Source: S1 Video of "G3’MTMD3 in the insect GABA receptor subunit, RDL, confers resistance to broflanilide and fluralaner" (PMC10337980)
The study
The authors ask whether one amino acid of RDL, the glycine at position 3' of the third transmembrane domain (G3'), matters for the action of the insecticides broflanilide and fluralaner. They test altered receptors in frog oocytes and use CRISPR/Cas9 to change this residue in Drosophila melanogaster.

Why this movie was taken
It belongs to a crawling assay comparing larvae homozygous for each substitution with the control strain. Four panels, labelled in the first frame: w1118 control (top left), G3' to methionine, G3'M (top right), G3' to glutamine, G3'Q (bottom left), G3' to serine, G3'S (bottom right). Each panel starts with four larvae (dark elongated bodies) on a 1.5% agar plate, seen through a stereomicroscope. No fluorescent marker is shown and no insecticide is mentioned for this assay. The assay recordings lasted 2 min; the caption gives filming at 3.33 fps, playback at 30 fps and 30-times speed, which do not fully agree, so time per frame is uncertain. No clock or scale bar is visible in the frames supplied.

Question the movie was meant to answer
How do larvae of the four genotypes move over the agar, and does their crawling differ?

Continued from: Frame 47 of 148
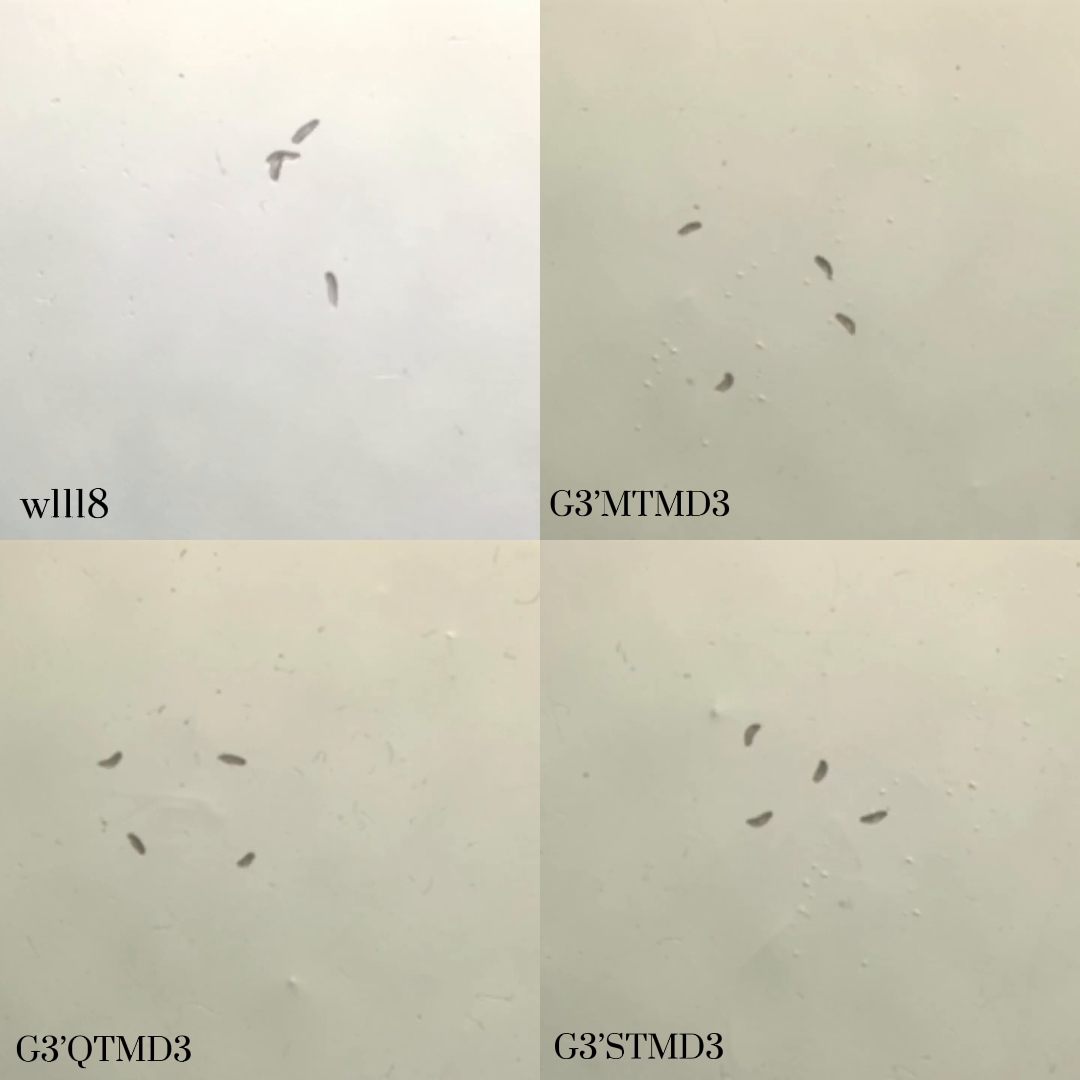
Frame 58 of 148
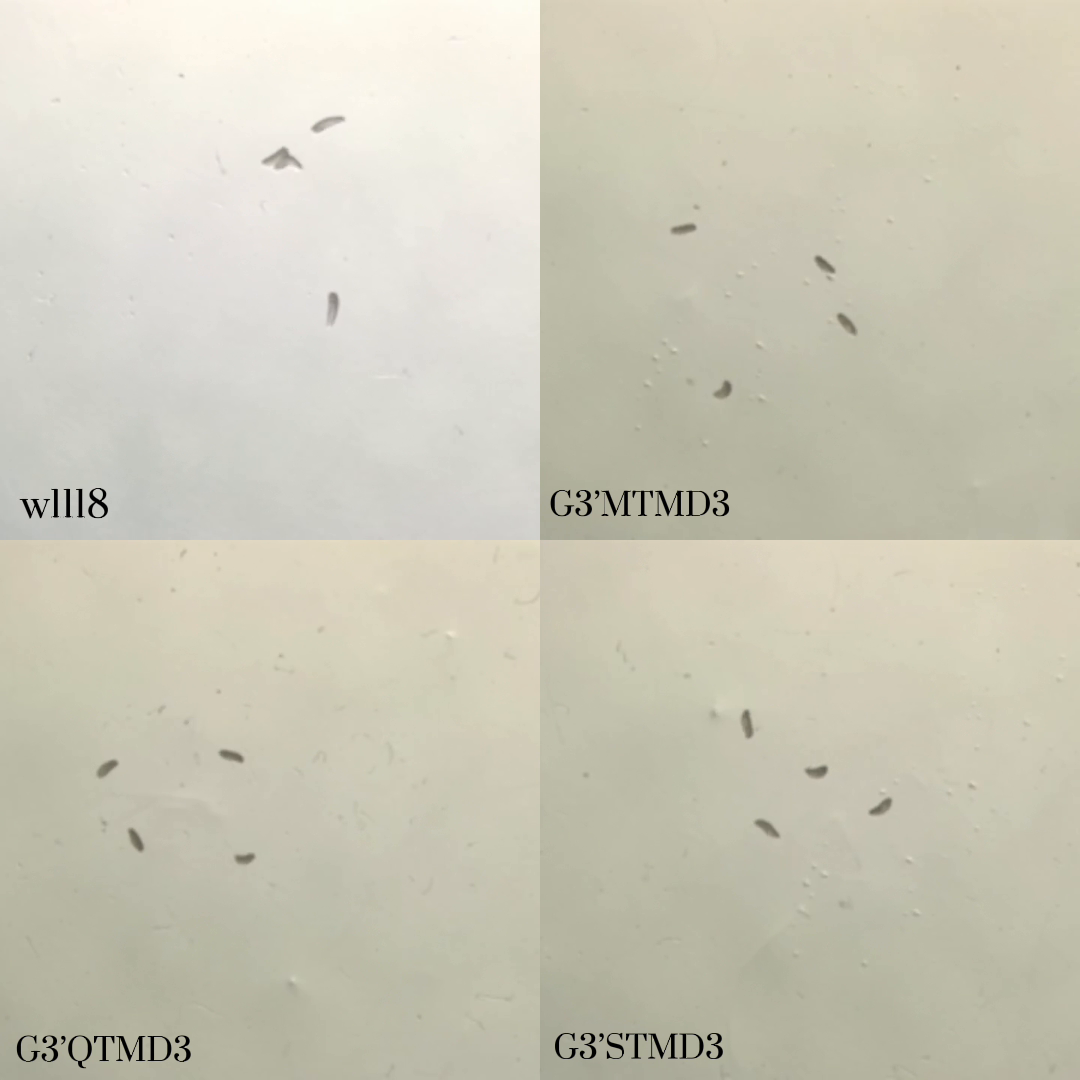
The two control larvae in contact give up forward travel for reorientation. The crossing larva's front end stops gaining ground, its partner's rear swings round until the two lie side by side, and then their front ends fan apart while their rear halves stay together, the partner's emerging beyond the other larva on a sharply new line. Pausing and then bending away fits the touch response known from other work, although mutual obstruction could also stall them. The two free controls still gain over half a body length each, one arching as it goes.

The G3'S larvae complete bend-and-straighten cycles: one curls then extends, and another arches then straightens on a new heading, each gaining about 40% of a length. A third travels similarly while bent; the fourth tightens into a C.

One G3'Q larva curls and reopens almost where it began, and one G3'M larva straightens, then curls again after about a third of a length. Repeated bending with little propulsion suggests that steering often fails to hand over to trunk waves, perhaps through altered inhibition, though low drive remains possible.

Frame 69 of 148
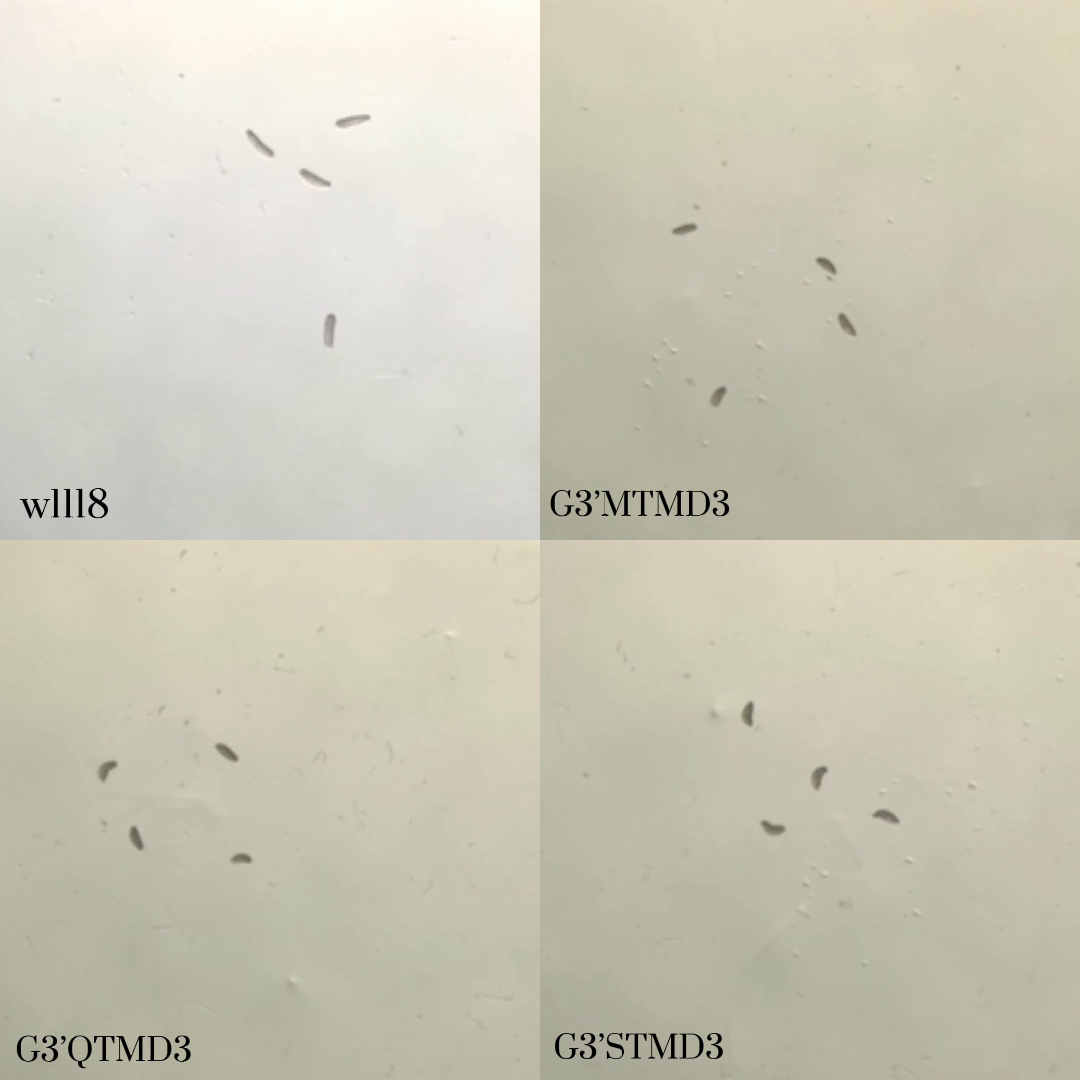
The two touching control larvae resolve their encounter by turning and crawling away. The one that had been crossing hooks its front end back across the other, forming a Y, then both straighten and separate, leaving a clear gap. They leave on headings roughly 145 degrees from those on which they met, as touch-evoked reorientation would predict. They had been in contact for about 25 frames, a long interruption by these animals' standards, but a reversible one: their switch back from one-sided bending to trunk waves is intact. The two untouched controls each run about two-thirds of a body length.

The G3'S larvae lose their earlier gains to steering: one edges forward about a third of a length and then bends, two swing to new headings, and the fourth bends one way, straightens, then curves the other way. One G3'Q larva pivots and then hooks, and another appears to reverse its curl, both almost in place. One G3'M larva bends and straightens without travelling, while the curled one opens and gains about a third of a length.

Because some mutants can bend both ways, a fixed one-sided muscle defect is unlikely. Altered central inhibition that favours repeated bends over runs remains plausible, as does low drive.

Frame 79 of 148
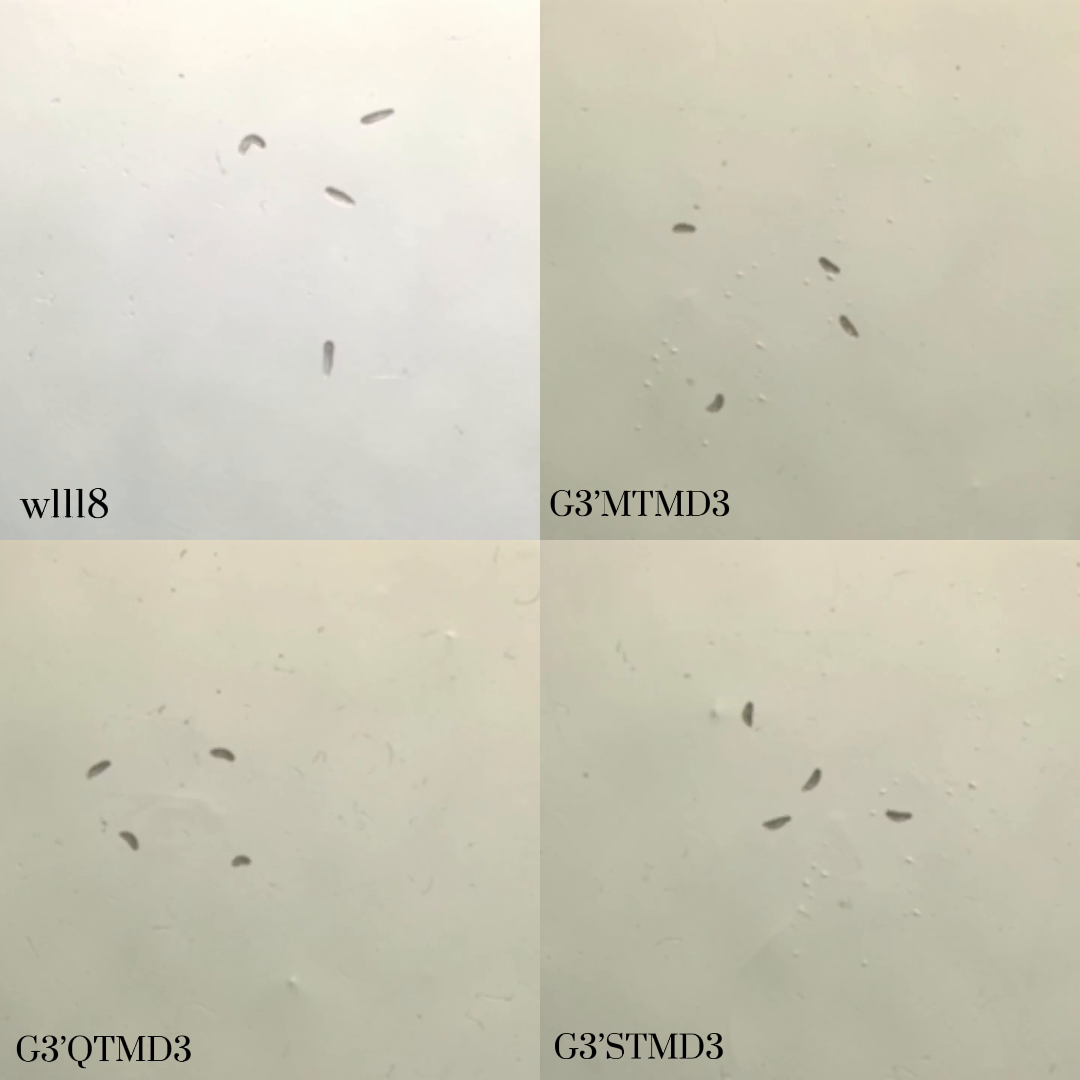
The control larvae are mostly running again, and three keep their headings while gaining about 70 to 90% of a body length, as expected when contraction waves repeat evenly on both sides. The fourth barely advances, bends slightly and straightens, then abruptly folds into a deep arch at the end of the interval. Such a fast change suggests strong one-sided recruitment of body-wall muscle, probably the start of a large turn.

One G3'S larva gains about half a length; two others straighten, one on a new heading, with little travel, and the fourth stays put. One G3'Q larva unhooks and edges forward about a third of a length, while two others arch and the fourth stays curled. One G3'M larva bends and then opens almost in place, so this bend ends without a run.

Because these gains are scaled to each larva's own length, small bodies alone do not explain the gap. Poor initiation or maintenance of waves under altered RDL inhibition fits, but low drive or weaker propulsion could too.

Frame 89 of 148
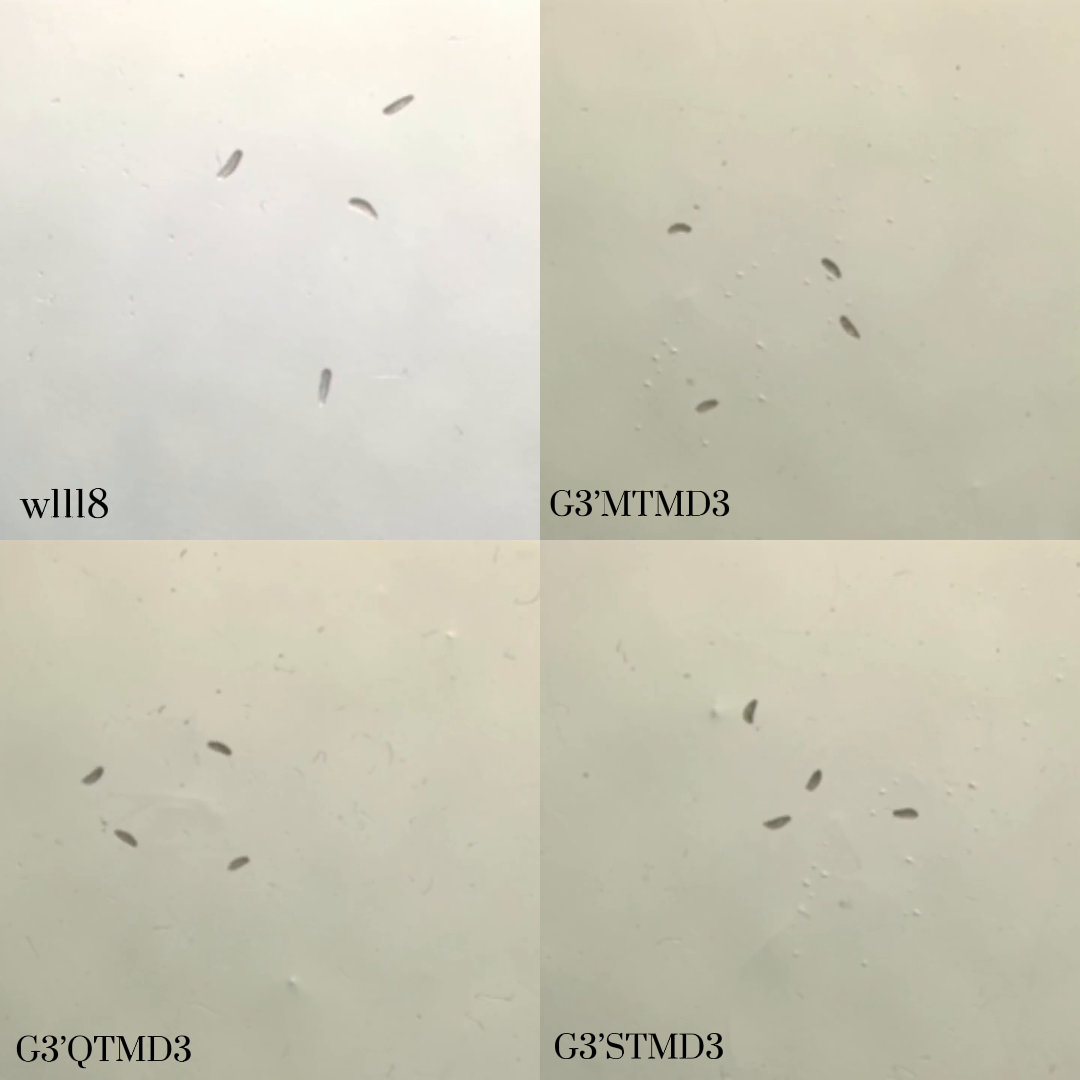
The arched control larva confirms that its deep fold was the start of a large turn: its trunk unfolds smoothly onto a new line and it crawls on, shifting about 80% of a body length overall. Its one-sided contraction gives way to propulsion without a visible pause. The other three controls keep running, each gaining roughly 70 to 80% of a length, and one curves as it travels, so crawling and mild steering can overlap. Their travel comes in pulses, a forward jump of about 12 to 16% of a length every three or four frames with little movement between, and each jump is probably one stride.

The G3'Q larvae relax their bends, including the tightly curled one, yet gain a third of a length at most. One G3'M larva opens from a curl and shifts about 40% of a length while another bends in place. In G3'S, only one larva clearly advances, by about 30%, so this genotype's earlier advantage over the other mutants is intermittent.

Release from bending therefore looks preserved in the mutants, and the weaker step is sustained propulsion afterward. None of the tracked mutants jumps more than about 8% of a length in one frame, so their strides look weak or absent here. Altered RDL inhibition could disrupt wave generation, but contraction within segments is not resolved, and low drive remains possible.

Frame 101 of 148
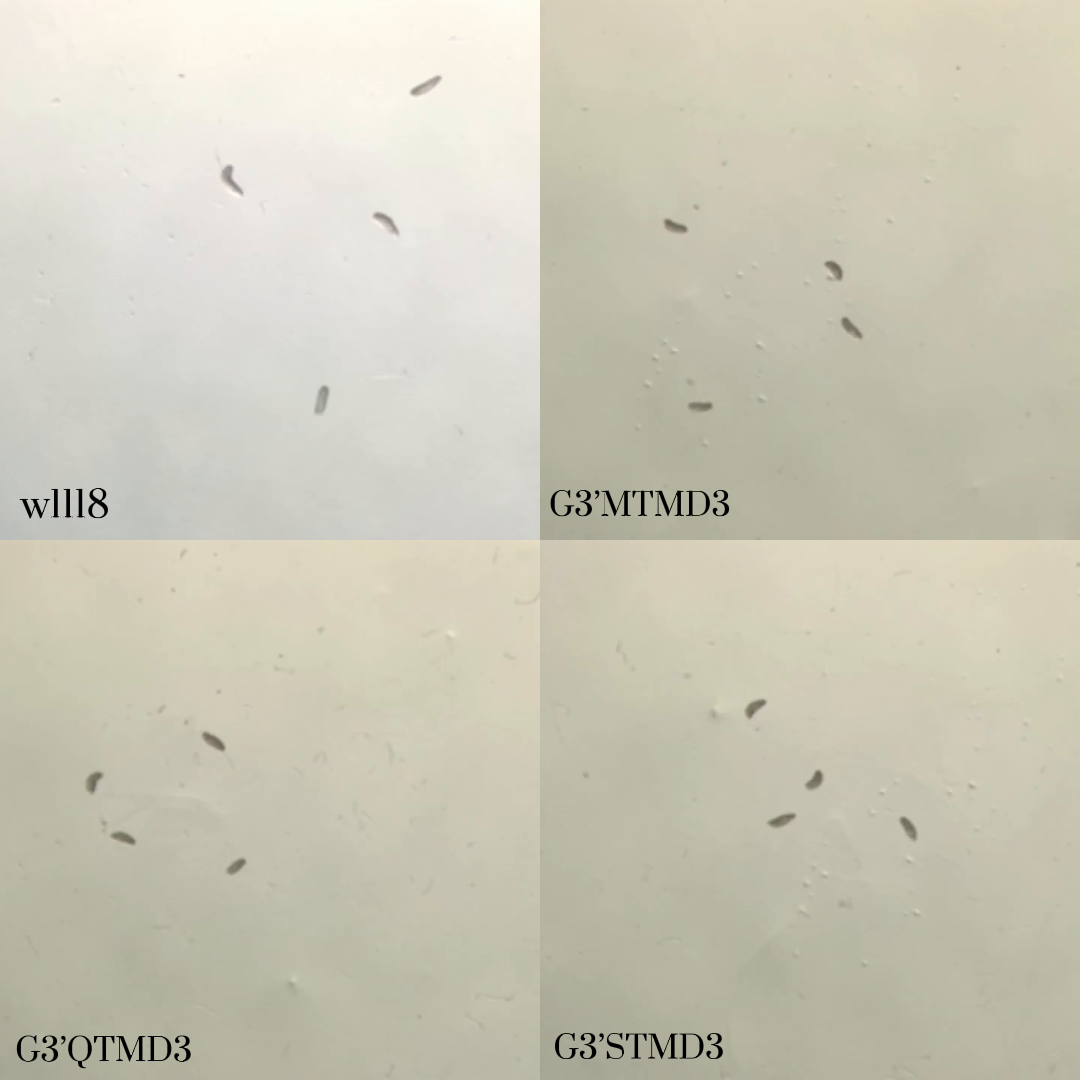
The control larvae show two outcomes of a front-end bend: commitment to a turn, or a return to the old course. One runs about half a body length, then abruptly hooks; its leading end swings onto a new line while the rear stays curved, so this turn is unfinished. Another gains about 40%, briefly flexes its leading end and straightens without turning, a pattern resembling the exploratory head sweeps known from other work. The other two run about 85% and one full length.

One G3'S larva also completes a turn, arching and then straightening about 60 degrees off its old heading, but with little run afterward. Another curls and partly reopens on a new heading. One G3'Q larva hooks nearly in place while another edges forward about 30%; G3'M larvae arch, straighten or pivot, gaining a quarter at most.

Steering thus remains active in the mutants, while runs stay scarce. Altered RDL inhibition may weaken the bend-to-run switch, but low crawling drive still fits.

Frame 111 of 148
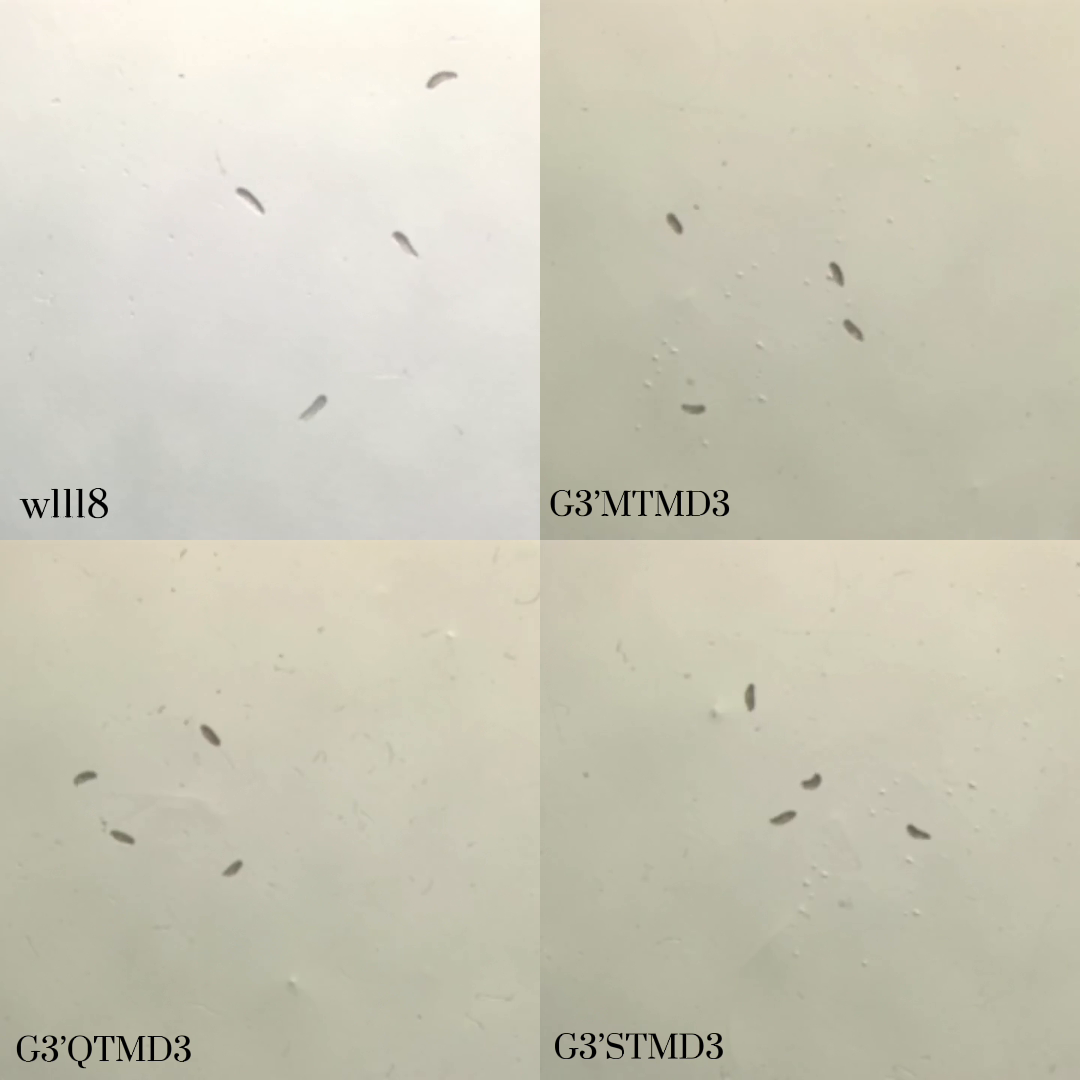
The control larvae complete the turns they begin, and a turn's two stages separate clearly. One runner throws its front end sharply sideways almost at once, then takes most of the interval to bring its rear into line, ending straight about 35 to 40 degrees off its old axis. The quick stage probably reflects one-sided recruitment of front-segment muscles, and the slower one trunk waves carrying the rear around. The hooked control noted earlier straightens early and runs about three-quarters of a length, and another gains nearly as much. The fourth gains about half and ends curved.

The mutants turn too. One G3'S larva bends, then straightens on a new heading with about 40% of a length gained, and one G3'Q larva unhooks with a similar gain. One G3'M larva arches and re-extends by pivoting in place, and another unbends with almost no travel.

Some mutant turns therefore do yield a little ground, so the bend-to-run switch looks unreliable rather than absent. Altered RDL inhibition or low drive could each explain that.

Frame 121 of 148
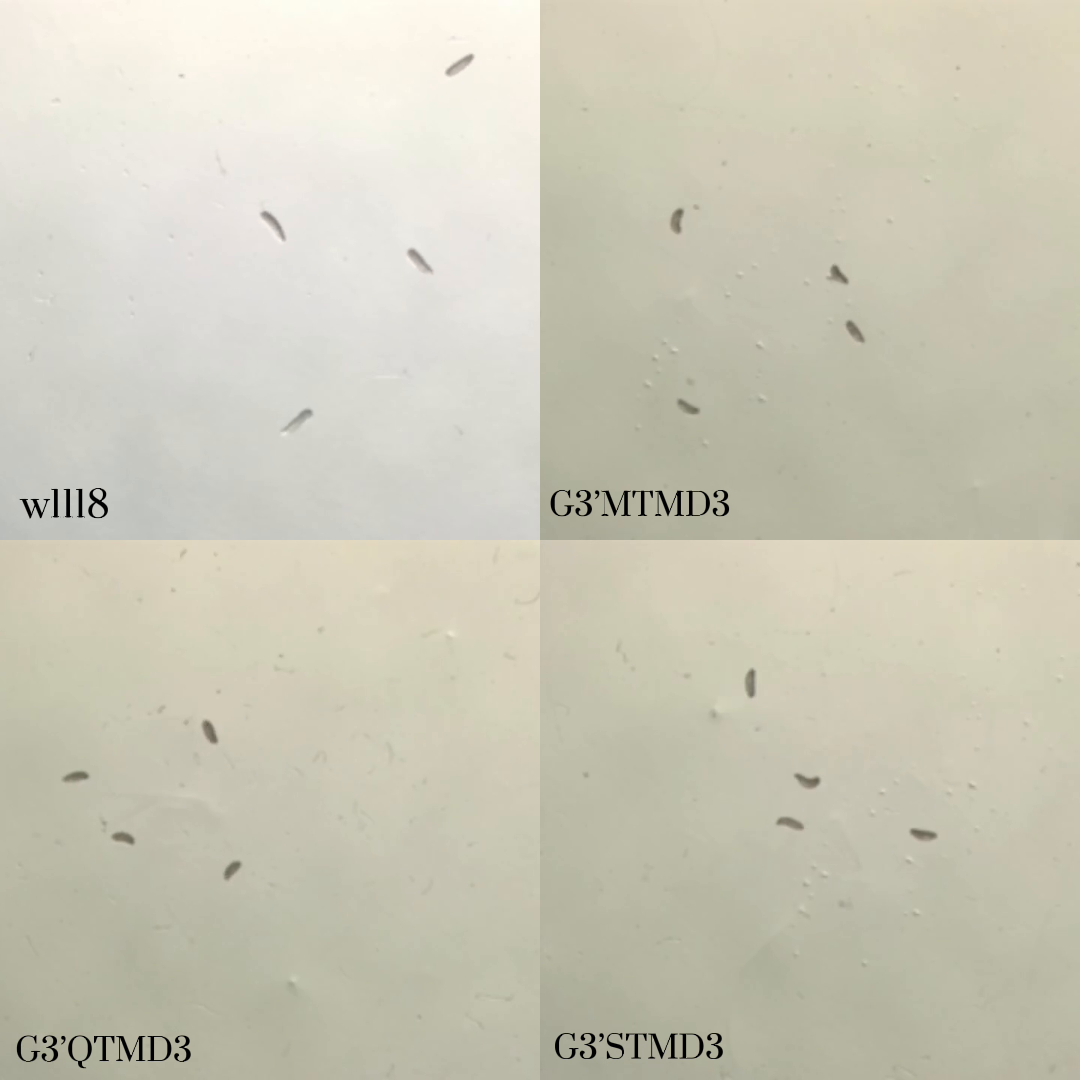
The control larvae are all propelling themselves again, gaining about 60 to 95% of a body length each. The one that ended curved straightens almost at once, then flexes its front end partway through its run and re-extends on a slightly new heading, so trunk waves and mild steering continue together.

One G3'S larva, straight nearly throughout, covers about half a length, and one G3'Q larva about a third, so sustained forward movement is possible with either substitution. Another G3'S larva arches and straightens roughly 40 degrees off its old heading, with little gain. One G3'M larva curls and stays bent, while another bends and then opens on a new heading, both almost in place.

One G3'M and one G3'Q larva stay fairly straight yet barely travel. Excess bending therefore cannot be all that displaces runs: waves may also start rarely or push weakly, whether through altered RDL inhibition, low drive or poorer general condition.

